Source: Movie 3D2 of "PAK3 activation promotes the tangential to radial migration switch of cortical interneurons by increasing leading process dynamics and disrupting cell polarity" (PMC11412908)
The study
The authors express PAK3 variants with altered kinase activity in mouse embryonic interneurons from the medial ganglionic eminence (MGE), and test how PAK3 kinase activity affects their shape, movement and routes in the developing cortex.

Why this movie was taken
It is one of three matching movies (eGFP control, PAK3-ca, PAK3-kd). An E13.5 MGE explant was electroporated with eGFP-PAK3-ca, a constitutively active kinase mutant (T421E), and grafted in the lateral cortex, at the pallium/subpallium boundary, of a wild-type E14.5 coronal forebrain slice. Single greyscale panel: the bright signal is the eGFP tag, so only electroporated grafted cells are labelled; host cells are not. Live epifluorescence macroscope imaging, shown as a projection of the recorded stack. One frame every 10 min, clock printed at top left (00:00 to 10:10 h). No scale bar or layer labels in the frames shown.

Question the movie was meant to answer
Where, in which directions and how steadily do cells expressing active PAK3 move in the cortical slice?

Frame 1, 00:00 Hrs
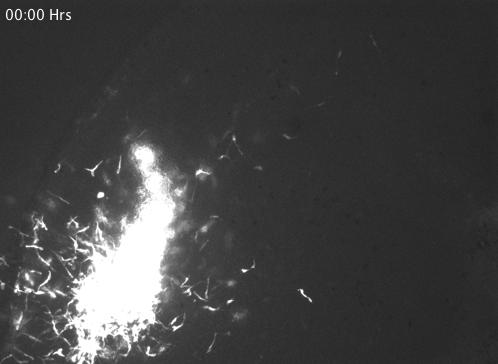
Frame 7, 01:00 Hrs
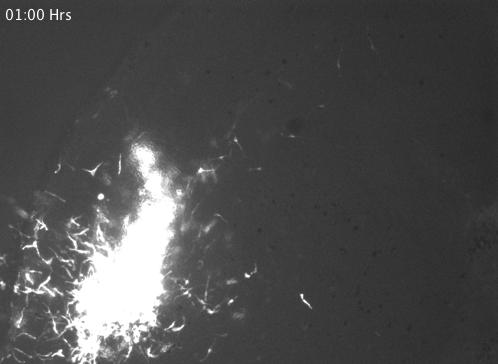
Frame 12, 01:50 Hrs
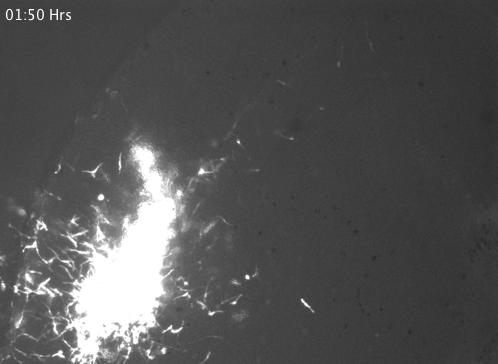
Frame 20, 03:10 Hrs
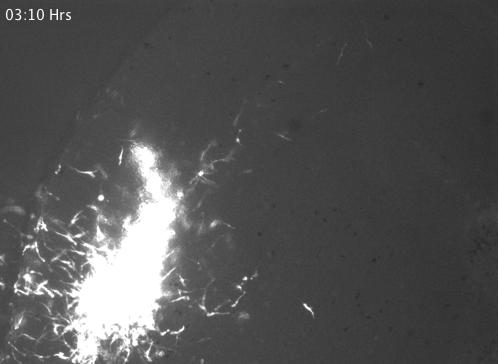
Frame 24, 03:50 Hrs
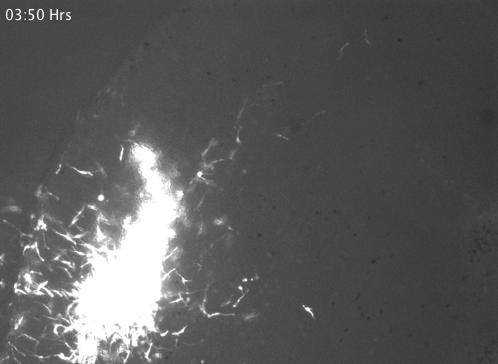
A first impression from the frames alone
Active-PAK3 cells change from mixed orientations to a parallel palisade without an advancing front. Seen: at the start neighbouring cells point in many directions with bent or forked processes. By about 04:40, and more clearly from about 06:00, those next to the graft lie nearly parallel, pointing from graft to slice edge. Most bodies stay close to the graft. Known: MGE interneurons normally spread tangentially before turning radially into the cortical plate. Inference: sustained kinase activity may let cells read or adopt a radial axis, perhaps along host radial glia or through mutual alignment, while nuclear advance lags. This separates orientation from travel at the population level. Alternatives are new cells emerging already aligned, or crowding alone.

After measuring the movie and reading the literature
Active-PAK3 interneurons partly line up toward brain surface
In one brain slice, migrating interneurons carrying an always-active PAK3 kinase become modestly and patchily more aligned toward the brain surface over ten hours, but control cells in a matching movie change by about as much and the paper already reports this radial orientation.

Two tests the claim needs came out against it or stayed undecided. The reader's own refutation test, an equal rise in control, is met for eGFP: the PAK3-ca minus eGFP difference is 0.00 (95% -0.20 to 0.23), though density and graft position are unmatched. And automated tracks show no average turn toward the radial axis.

What is seen is a modest, patchy trend. Beside the graft, labelled interneurons start bent, forked and variously oriented, and by mid-movie more of them point to the pia. Fibres within 22.5 degrees of the pial normal were 3 of 18 in frame 1, 13 of 19 in frame 47 and 10 of 17 in frame 62. Nematic order rose from 0.17 to 0.30, in every filter setting tried. But two of six blocks along the pia carry most of the change, one falls, and the fibre-level interval includes zero. Palisade overstates it.

The missing front is half right. The gap below the pial band empties while the pial band fills, yet some traces shift up to about 30 pixels radially, both ways, and the authors draw radial tracks from this movie in the same place. Orientation is not shown to be separate from travel.

The simplest account is ordinary settling into the cortical plate. Control cells do it too: 4 of 18 radial fibres at the start, 10 of 13 at the end. The kinase-dead slice shows no clear gain, with a weak upward drift in some settings, and its difference from PAK3-ca does not exclude zero. So I do not claim from these movies that kinase activity is needed. Nor do they rule out that active PAK3 helps: in vivo, PAK3-ca cells in the plate were more radial than eGFP cells (Fig 5D), while the inhibitor FRAX597 left plate orientation unchanged (Fig 5E3).

The paper states the main point: PAK3-ca cells migrate radially in the plate above the graft and stabilise their leading process there, with most processes radial in fixed slices. Interneurons turning radially on meeting radial glia were imaged earlier in wild-type slices (PMC1950908). Here glia are unlabelled, so the guide, and any role of crowding or cell replacement, is untested. What remains new is a descriptive time course from one slice per construct. Interest is low.

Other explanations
1) Replacement: new cells emerge aligned or misaligned ones leave, residents do not rotate (about 40% as a contribution, compatible with the above). Within-track alignment did not change on average (38-43 tracks, p 0.46-0.72). One linker made later-appearing fibres more aligned (18 tracks 0.43 against 13 early 0.15); a rotation-tolerant linker gave no difference (15 tracks 0.30 against 23 at 0.25, p 0.88). Misaligned tracks gained 0.17-0.22 and aligned ones lost 0.03-0.11, as regression to the mean would give. No manual cell tracking was done, so unresolved.
2) Crowding or mutual alignment: about 15%. Against: ridge area falls slightly (1237 to 1094 px), fibre number stays 16-20. For: most change is beside the dense graft. Sparse grafts needed; not available.
3) Display, saturation or defocus artefact: about 10%. For: saturated pixels in the strip rise 58 to 223. Against: rise remains with saturated areas excluded and percentile thresholds. Defocus was not tested separately.
4) Sampling: few fibres in one field, two blocks carry the effect; about 20% that no strip-wide change exists.
5) Excess kinase activity decouples orientation from nuclear advance: about 5%.
6) Host radial glia as guide: cannot be tested here.

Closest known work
PMC11412908 (source; read in part, Figs 3-6 viewed): same cells and strip, radial migration and orientation reported; what is left as new is only a time course of order. PMC1950908 (opened in passages): wild-type live slices, 13.9% of interneurons switch from tangential to radial on contact with radial glia; no PAK3, no population order; it also cites fixed tissue where leading processes were not aligned with glia. PMC5167520 (abstract only): interneurons fail the tangential-radial switch when thalamocortical axons are disrupted. PMC4522564 (abstract only): tangential then radial reorientation, N-cadherin in the pathway.

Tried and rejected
Structure-tensor order: near-graft order fell; judged biased by the bright graft border and replaced. A ridge script failed. A first linker suggested later fibres were already aligned; lost with a rotation-tolerant linker, so not claimed. A claim that kd lacks the rise was weakened after the block bootstrap. One search for nematic or palisade order in migrating neurons found nothing close, which is weak evidence of absence. Not run or not possible: manual tracking, radial-glia label, sparse or density-matched grafts, further slices.

